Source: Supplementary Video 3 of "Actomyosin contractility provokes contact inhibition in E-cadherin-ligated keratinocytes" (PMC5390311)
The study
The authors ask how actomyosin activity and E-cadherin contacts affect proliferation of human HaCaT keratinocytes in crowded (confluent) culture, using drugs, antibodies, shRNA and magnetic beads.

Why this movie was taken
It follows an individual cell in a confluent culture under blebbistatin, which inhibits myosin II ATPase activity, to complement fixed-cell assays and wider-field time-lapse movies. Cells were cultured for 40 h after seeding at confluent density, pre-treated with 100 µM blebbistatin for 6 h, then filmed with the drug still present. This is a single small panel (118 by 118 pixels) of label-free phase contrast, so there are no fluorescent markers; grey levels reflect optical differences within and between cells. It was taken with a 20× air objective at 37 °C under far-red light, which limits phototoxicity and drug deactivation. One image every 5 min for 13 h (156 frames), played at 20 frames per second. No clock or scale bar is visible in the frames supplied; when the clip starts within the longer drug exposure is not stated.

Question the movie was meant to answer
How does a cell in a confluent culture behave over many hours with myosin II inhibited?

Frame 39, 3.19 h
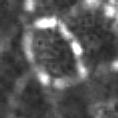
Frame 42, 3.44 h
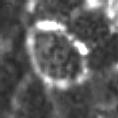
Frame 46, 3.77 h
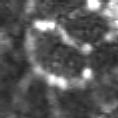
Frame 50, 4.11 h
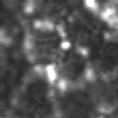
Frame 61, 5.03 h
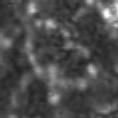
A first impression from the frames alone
A two-sided furrow ingresses under blebbistatin, then reopens. Seen: the cell becomes a smooth oval at 3.44 h. Its margins then indent from opposite sides by 4.11 h and a bright link nearly spans the gap around 4.45 h. The gap reopens from about 4.7 h, and one outline remains by 5.87 h. Known: myosin II normally drives furrowing, and blebbistatin commonly blocks cytokinesis. Inference: the cell began cytokinesis and failed to stabilise the furrow. Substantial ingression after more than 6 h in 100 µM drug suggests residual motor activity, polar traction or furrow assembly that needs little motor power. A completed division with a flat, invisible daughter contact remains possible.

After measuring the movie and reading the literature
Drugged skin cell pinches, then fails to divide
In two of four drug-treated skin cells followed closely, the cell pinched in from both sides and then relaxed to one outline; the paper itself already presents one of them as an incomplete division.

What cannot be tested comes first. These are unlabelled phase movies at one dose, so chromosome segregation, nuclear number, RhoA or anillin zones and the source of force are all untested.

What is seen holds. The central keratinocyte becomes a smooth oval at frames 41-43, dents on its upper-right side and then its lower-left, and shows a thin link across the neck around frames 52-57. The distance between its bright margins on one hand-placed axis falls from 49 px at frame 40 to 19 px at frame 55, then recovers to 37-38 px by frames 64-66. Recovery is therefore incomplete, about 78%. A second measure, a thresholded gap, was noisy and misread frame 42. Drift is about 1 px and no frames repeat. Later frames show one outline and no visible septum, in poor contrast.

The best reading is cytokinesis that started and failed in this cell. Of four blebbistatin cells followed at 5-min steps, three indented from two sides, and two of those clearly reopened: the main cell and one in Video 2, whose width goes from 26.8 to 16.5 and back to 26.2 px. One stays dented until it fades. One flattens with little furrow. These cells were chosen by eye, so no rate follows. In DMSO only one division was followed at full rate; it splits quickly but the daughters then overlap, so the control is weak. The paper's own S1c shows a DMSO cell dividing.

The mechanistic part of the first reader's note is untested. A neighbour bulges against the first dent and may contribute. Published work goes against easy furrowing in this drug: para-nitroblebbistatin completely stopped ingression in RPE-1 cells, and brief 100 µM blebbistatin inhibited furrowing in HeLa. Incomplete inhibition in these HaCaT cells is the simplest reconciliation, by inference. Myosin-poor constriction is possible in a Dictyostelium model and in vitro.

The source paper already reports the event. Video 3 is titled 'Incomplete cell division followed by cell death', and Fig. S9c prints this cell at 200, 250 and 300 min: oval, furrowed, reopened. The text calls such failure previously reported. It also finds no significant rise in binucleate cells at 6 h, before this film starts. What remains new is a width curve for one cell and one clear repeat.

Verdict: real, probably failed cytokinesis, already in the source paper and expected for this drug. Interest is low.

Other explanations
1. Completed division with an invisible flat daughter contact: about 0.09. For: low contrast after frame 64. Against: lobes visibly rejoin at frames 58-64, no septum to frame 118, and the later shrinkage involves one body (supplied sheets, frames 131-156).

2. Dents pushed in by neighbours, no cytokinesis: about 0.05. For: the upper-right neighbour bulges against the first dent at frames 43-46. Against: the opposed dent, the link, and a Video 2 cell that does the same with no such bulge seen.

3. Focus, drift or splice artefact: about 0.01. Drift is about 1 px and no frame repeats.

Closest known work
Nearest: PMC5390311 (source; passages, S1 and S9 opened): the same cell and the same claim. What is left as new is only the width-against-time measurement and the observation that one Video 2 cell does likewise.

PMC5673306 (opened, passages): 50 µM para-nitroblebbistatin completely suppressed furrow ingression in hTERT-RPE-1 cells; this differs, since clear ingression is seen here.

PMC3672163 (opened, passages): HeLa depleted of MKlp1 or MKlp2 furrow and then regress; same sequence, different cause. It also reports that brief 100 µM blebbistatin inhibited furrowing, which differs from this cell.

PMC3343096 (opened, passages): Dictyostelium model in which adhesion and protrusion can replace myosin II to start ingression.

PMC8319318 (opened, passages): anillin constricts actin rings without motors, in vitro.

PMC8654997 (opened, passages): optogenetic relaxation; passages read did not address this case.

The classic blebbistatin cytokinesis papers, including the source's ref. 29, were not opened. Searches covered titles and abstracts only.

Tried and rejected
Locating Video 3 within Video 2 by template matching: the best hit was a different rounded cell, so no shared cell was found; this does not prove that the two fields differ. The fixed-threshold inner gap was noisier than peak-to-peak distance. The ring detector picked up many non-mitotic and, in DMSO, floating cells, so its totals are not used as frequencies. The first view of one Video 2 candidate used wrong coordinates and was redone; that cell stays dented to frame 114 and then fades, so it is not counted as reopened. The DMSO division viewed shows two rings at frames 50-52 that overlap into one from about frame 54, so its final outcome was not verified.

